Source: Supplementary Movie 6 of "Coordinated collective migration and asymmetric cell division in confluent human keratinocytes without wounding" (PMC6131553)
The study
The authors culture HaCaT cells, a human epidermal keratinocyte line, deprive them of serum, re-stimulate them with serum or EGF, and use live imaging to study how single cells and cell sheets move and divide.

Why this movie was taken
It follows an integrin, an adhesion protein linking cells to the matrix, in living cells plated at low density, so that individual cells can be viewed. The cells stably express mCherry-Histone H2B (nuclei) and are labelled with an Alexa647-tagged antibody against integrin α6. Colours are not stated in the text available; from the frames, nuclei appear to be shown in green and integrin α6 in red. Matching fixed-cell experiments used 48 h of serum deprivation, then EGF with 0.07 mM calcium; the same treatment is likely here but not confirmed. Single panel, glass-bottom dish, probably confocal. The printed clock runs from 0 to 21 min over 22 frames, about 1 min apart. No scale is given.

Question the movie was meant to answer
Where in each cell is integrin α6 found, and how does its distribution relate to the cell's movement, if at all?

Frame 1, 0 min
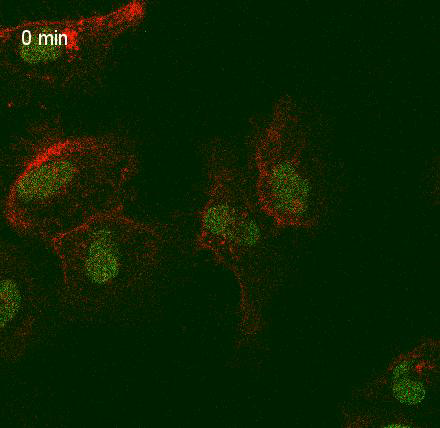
These are human epidermal keratinocytes at low density, so most have free edges and few neighbours to constrain them. Integrin α6 pairs with β4 or β1 to bind laminin, which keratinocytes secrete beneath themselves. In other keratinocyte work, α6β4 builds stable hemidesmosome-like anchors linked to keratin, and EGF signalling can loosen them, while actin-driven lamellipodia advance the front. If these cells were starved and then given EGF, as is likely, they should be primed to move. The experiment asks whether α6 marks a particular side of a moving cell.

The cells are already polarised in α6. In one, the antibody labels a dense crescent curving closely around one side of an off-centre nucleus, while the broad cell body on the other side carries only faint signal. A neighbour across the gap also concentrates α6 along one flank, and another cell, which contains two nuclear bodies, extends a thin, α6-positive process that could be a retraction tail. Bright clusters beside some nuclei may be internalised integrin or folded membrane. The H2B-labelled nuclei look like interphase nuclei, with no condensed mitotic chromosomes. The crescent's position suggests a cell rear, with the faint side a spreading lamella, but a single frame cannot give direction; displacement must decide.

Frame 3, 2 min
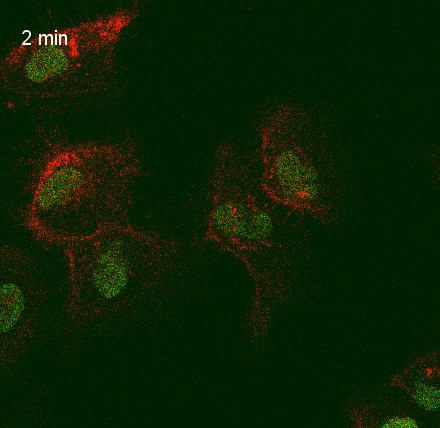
The cells are now moving, each away from its α6-rich side, so displacement supports the crescent as a cell rear. In the crescent-bearing cell, the α6-dense edge and nucleus travel together toward the faint lamella, the nucleus by roughly a quarter of its length in two minutes. The far margin advances much less, so this step looks dominated by rear retraction, probably driven by actomyosin. Neighbours head in different directions, yet the uppermost cell and the one beside the binucleate cell also leave their α6-rich flanks behind them; a stationary speck near the uppermost cell argues against stage drift.

Because α6 keeps pace with the retreating edge, it cannot all be fixed to one patch of matrix; sliding, or release and re-binding, could explain this.

The binucleate cell's process shifts sideways with the cell, so it is better read as an arm of a concave trailing edge than as a retraction tail.

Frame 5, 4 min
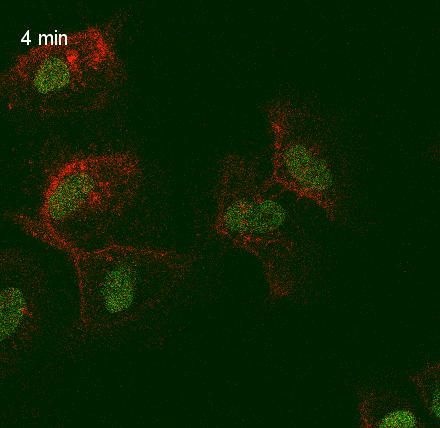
The cells keep advancing away from their α6-rich rears, and the rears are now visibly being pulled in. The binucleate cell's lower arm shortens steadily through both minutes as its nuclei move forward, so it does retract lengthwise; my earlier note undersold it as a tail. In the uppermost cell the bright α6 at the trailing corner draws in toward the body, leaving only a faint strand that is probably a retraction fibre. Most α6 therefore travels with the membrane, with little left on the matrix, as expected if adhesions slide or release and re-form under actomyosin pull.

The crescent stays against its nucleus as both move, but a new α6-positive process appears at the rear corner this cell shares with the cell below. It runs back over ground that the crescent itself covered at the start of the movie, yet its outer part lies where α6 was weak or absent at 3 min, so it is not simply membrane left behind. It may be a small rear protrusion, or a fibre coming into focus, and either touching cell could own it. Puncta ahead of this nucleus become clearer, perhaps internalised integrin, though antibody signal alone cannot distinguish that from surface folds.

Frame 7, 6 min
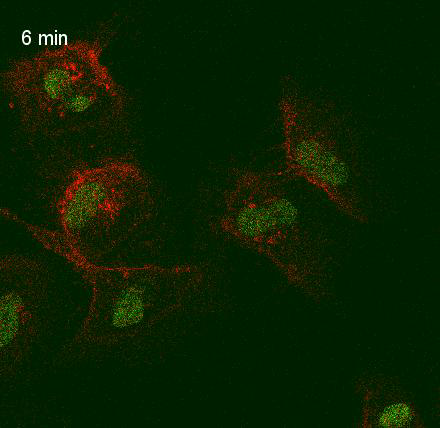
The cells keep migrating with α6 at the rear, and the trailing edges now look under tension. In the cell beside the one I called binucleate, the notched rear margin straightens into a smooth α6 line as its nucleus advances; the latter's concave rear flattens too. This suggests contractile pull along the edge, with α6 adhesions shifting or turning over.

The process at the crescent-bearing cell's rear corner is drawn out from both ends. Its broad base moves forward and converges on the margins of the cell below, making that lower cell the likelier owner. Its tip meanwhile reaches farther back, opposite to the direction in which both cells travel. Passive stretching of an anchored tail would leave the tip in place, so a rearward protrusion, or a thin strand coming into focus, remains possible.

In the uppermost cell, a second H2B-positive body appears and brightens while the first shrinks. Without condensed chromosomes this is not mitosis; probably a lobed nucleus is deforming or turning through the optical section. The "binucleate" cell's two bodies now look continuous, so it too may have one lobed nucleus.

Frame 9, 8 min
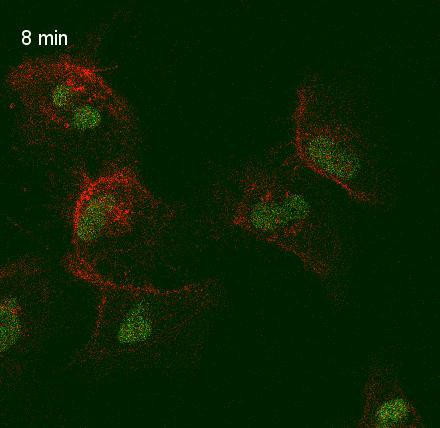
The lower cell releases most of the tail it had trailing past the crescent-bearing cell. The α6-positive process stays stretched through 7 min, its base continuous with two margins of the lower cell, but by 8 min it has collapsed into a blunt, α6-rich rear corner, with only faint traces along its former path. That is far faster than the steady advance of either nucleus, so its distal adhesions probably gave way under accumulated tension and the tail recoiled, carrying most of its α6 with it; a move out of the focal plane would not explain the thickened corner as well. The corner still touches the lower end of the crescent. The taut α6 line along the border between the two cells becomes curved at the same time, as expected if the release eased tension there.

The uppermost cell also withdraws its rear corner, leaving a thin α6-positive strand. Its leading H2B-positive body enlarges as the rear one shrinks, compatible with a lobed nucleus shifting forward, though rotation through the optical section remains possible.

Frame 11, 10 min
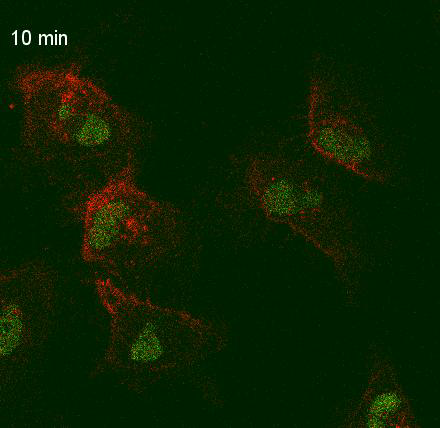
The crescent-bearing cell and the cell below it pull nearly apart, and the shared tail stays with the lower cell. At 9 min its α6-rich corner draws out again into a strand trailing back past the crescent cell; by 10 min the strand has shortened into a blunt apex on the lower cell, joined to the crescent cell only by faint α6 signal. The lower cell's nucleus moves away from this apex, so its α6 also marks a trailing region. Diverging traction from both cells probably thins their contact, although cell–cell junctions are not labelled.

The crescent stays against its advancing nucleus, so rear α6 enrichment outlasts most of the contact with the neighbour. Part of it also faces the uppermost cell, on the crescent cell's flank rather than its rear.

In the uppermost cell, the rear H2B body keeps shrinking as the front one enlarges, favouring forward transfer of a lobed nucleus. The "binucleate" cell instead shows its forward body shrinking, so nuclear rotation through the optical section remains possible.

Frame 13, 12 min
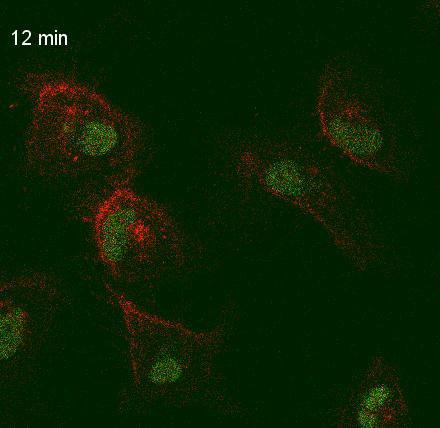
The cells keep pulling in their α6-rich rears, and those rears become more compact. In the uppermost cell, a broad rear band sharpens into a bright rim by 12 min, leaving faint α6 outside it, probably on retraction fibres or a thin trailing membrane. The crescent-bearing cell withdraws its upper rear corner, so its crescent wraps the advancing nucleus more smoothly. Contraction probably gathers α6 and membrane together at these edges, though folding could add to the brightness.

The lower cell's apex is drawn forward behind its nucleus, between two straight α6-rich margins that suggest tension. A thin α6-positive strand still reaches from this apex toward the crescent. Its nucleus, tapered toward the apex at 10 min, becomes a smooth oval by 12 min, perhaps as pull on it eases or as it rotates.

Ahead of the crescent cell's nucleus, α6 puncta gather into a tighter cluster, consistent with internalised integrin collecting there. The "binucleate" cell is an exception to the rear pattern. It now travels nearly at right angles to its first heading, with its α6 weak and lying to the side, while its lower arm lengthens. Its smaller H2B body nearly vanishes without a matching transfer of signal, so movement out of the section remains likely.

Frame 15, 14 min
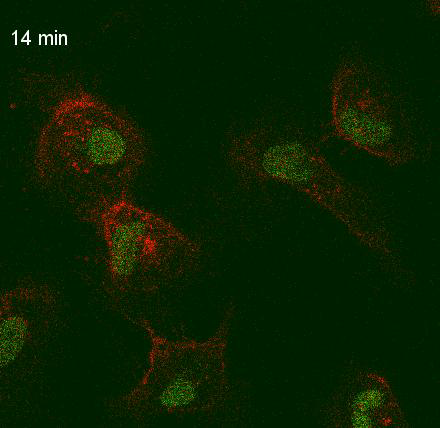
The lower cell is reorganising its rear from one pointed apex into a broad trailing edge held at two corners. Its α6-rich apex retreats faster than the nucleus advances, drawing in toward the cell body. By 14 min a faint strand still runs back toward the crescent cell, a second trails from the opposite corner, and the margins between them bow inward. This suggests contraction pulling the edge in where adhesion is weak while the corners hold.

The crescent-bearing cell's rear becomes angular, peaking where it meets the uppermost cell, and α6 now extends along its upper flank. A remaining attachment there may be resisting its advance. The lower-right cell withdraws its pointed end as α6 sharpens there, adding another α6-marked retracting margin.

In the uppermost cell, the small rear H2B body has disappeared. The "binucleate" cell instead shows one broader nucleus reaching toward its former second body, favouring a single lobed nucleus that reshaped or turned through the section. This cell is stretching out: its nucleus keeps moving away from the long lower arm, whose tip advances to the side, and α6 marks no clear rear.

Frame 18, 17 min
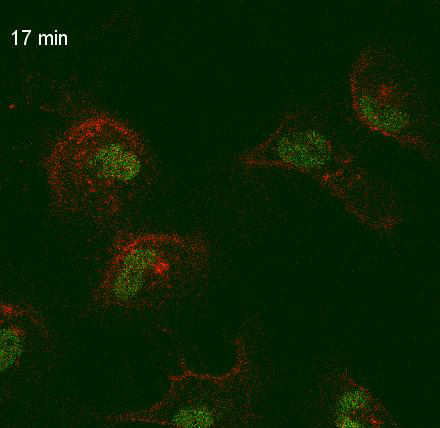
The crescent-bearing cell breaks its last visible tether to the uppermost cell and rounds off its rear. An α6-positive strand links the two at 15 and 16 min, supporting my idea of a restraining attachment; by 17 min it is gone and the pointed apex has become a smooth arc. As the nucleus turns from a sideways path to one leading away from that neighbour, α6 dims along the old rear flank but remains as a rim on the newly trailing side. That side, facing the uppermost cell, was already α6-rich before the turn, so the cell seems to have turned away from it rather than α6 following the new direction.

The "binucleate" cell, now elongated, repolarises. Its nucleus swings from its crosswise path toward the side of its long process, while the broad, faint margin opposite sharpens into an α6-marked corner that now trails. The long process persists to 16 min, when its tip lies over 150% of its 4 min distance from the nucleus, then shortens by about a fifth in one minute and ends in a blunt, broader margin. Elastic recoil after distal adhesions failed could explain this; so could the process widening into a new front.

In the lower cell, the rear edge bows deeply between lagging corners. Its strand toward the crescent cell thins and fragments, leaving a small α6-positive remnant, probably on a retraction fibre.

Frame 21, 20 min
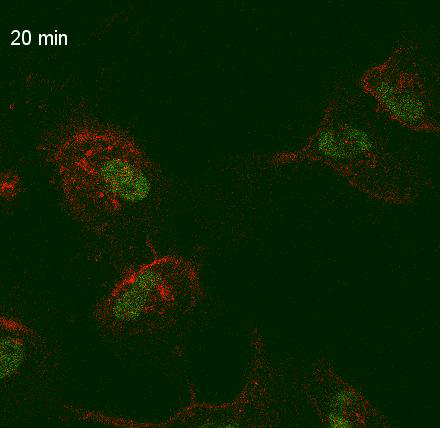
The crescent-bearing cell consolidates its new polarity. It retreats from the uppermost cell, and the diffuse α6 on its trailing flank condenses into a taut, bright rim hugging the nucleus. A small projection on that rim becomes a thin α6-positive strand by 20 min; its tip barely moves while the rim pulls away, so it is probably a retraction fibre. The rim therefore faces the current rear, but the bright α6 cluster, once ahead of the nucleus, has kept its side and now lies beside it.

The elongated "binucleate" cell advances fastest, at about one and a half times the crescent cell's rate. Its rear corner narrows into an α6-rich tail while the opposite arm draws in, so α6 again marks its rear. Its nucleus shows two lobes from 18 min, so it probably deforms or turns through the section. In the uppermost cell, α6 puncta become clearer between rear rim and nucleus, consistent with internalisation but not proof of it.

The lower cell's rear edge retreats between lagging arms. Its α6 remnant drifts after it, so it may still be tethered rather than left on the matrix. A compact, strongly α6-positive body with no H2B signal also enters the field behind the uppermost cell; it may be an anucleate fragment, or the end of a cell whose nucleus lies outside.

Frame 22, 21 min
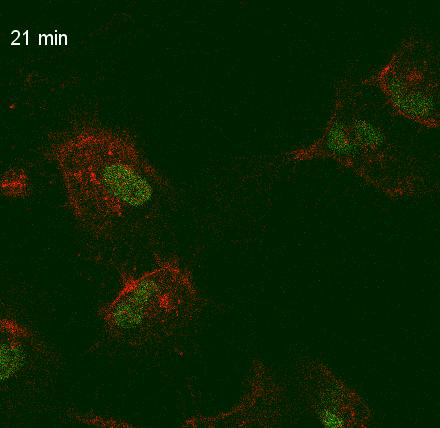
The cells end the movie still pulling in their α6-rich rears, and several rear attachments give way in this minute. The lower cell's lagging arm shortens abruptly, while the edge between its arms retreats further; its α6 remnant barely moves, so my 20 min idea that it is still tethered is weakened. The elongated "binucleate" cell's tail withdraws about twice as far as its nucleus advances, leaving only a faint α6 trace. This again suggests recoil as adhesions fail.

In the crescent-bearing cell, the retraction fibre shortens to a stub and the curved rim becomes straighter between two α6-rich corners, probably adhesions resisting contraction. The uppermost cell's flank also straightens as its α6 puncta become less distinct.

Across the movie, α6 concentrates at the rear of most cells and largely travels with it. The crescent-bearing cell turned away from a side that already carried α6, and the "binucleate" cell migrated crosswise for several minutes with no clear α6 rear before forming an α6-rich tail. That shows an association with migration direction, not a fixed rule; whether α6 steers the cell would need perturbation.

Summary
These sparsely plated keratinocytes mostly move by advancing a broad, α6-poor front and pulling in an α6-rich rear. α6 is already polarised at 0 min, so the movie does not show how the asymmetry arises. By 2 min the cells are leaving their α6-rich sides behind them, in different directions and past a stationary speck, which rules out stage drift. The crescent-bearing cell's nucleus travels over two nuclear lengths by 21 min. Most α6 keeps pace with the rear, so its attachments probably slide, or release and re-form.

Rear retraction is uneven. The lower cell's tail extends backward at 4–7 min, collapses by 8 min, re-forms as a strand, and its edge then bows between lagging corners by 17 min. The "binucleate" cell, later called elongated, turns crosswise at about 9–15 min while its arm lengthens, then shortens that arm at 16–17 min and forms an α6-rich tail. The crescent-bearing cell loses its tether to the uppermost cell by 17 min, turns, and sharpens α6 on its new rear by 18–21 min. Actomyosin and EGF probably drive this, but neither was visualised. In other keratinocyte work EGF dissolves hemidesmosomes through MAPK signalling, and a phosphorylated form of β4 is enriched at the trailing edge (PMC4651554).

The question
Integrin α6 concentrates along the trailing edge, often as a crescent against the nucleus, and on retracting tails. It is faint at the front, with some puncta near nuclei. The movie answers the location part well for most cells: 0 and 2 min establish α6 side and direction, 6 and 10 min show it persisting. Two cells are less tidy. The uppermost has α6 more diffuse behind its nucleus by 21 min, and the "binucleate" cell has no clear α6 rear at 12–16 min although it keeps moving.

The relation to movement is answered only partly. α6 usually marks the rear, but the movie cannot say whether it steers. Folded or thicker rear membrane could also raise the signal, and there is no membrane marker to exclude it.

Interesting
First, the crescent-bearing cell keeps an α6 cluster on one side of its nucleus from 4 to 21 min. It lies ahead at first but beside the nucleus after the turn, so it does not track the front. It may be internalised integrin; in breast cancer cells EGF drives β4 through early endosomes and back to the surface (PMC6315883). Its identity is uncertain here, and bivalent antibody could itself induce uptake. Test with tagged α6 or Fab fragments, Rab11 co-imaging and a surface acid wash.

Second, the side that becomes this cell's rear at 14–20 min was already α6-rich from 8 min, where it faced the uppermost cell. The heading swings by about 50° while the α6 rim turns much less, so α6 did not simply follow the turn. I am fairly sure of that in one cell, but release of the tether could equally have set the direction. The "binucleate" cell gives the opposite order: its α6 tail sharpens as it turns. Faster imaging of many turns, with optogenetic Rac activation to impose them and α6 or β4 depletion, would separate lead from follow.

Third, the "binucleate" cell shows two H2B bodies at 0, 10 and 21 min but one broad nucleus at 6 and 16 min. A lobed nucleus, perhaps deformed by contraction, seems likelier than two nuclei, but rotation through the section could contribute. Z-stacks with a lamin marker, with and without myosin inhibition, would tell.

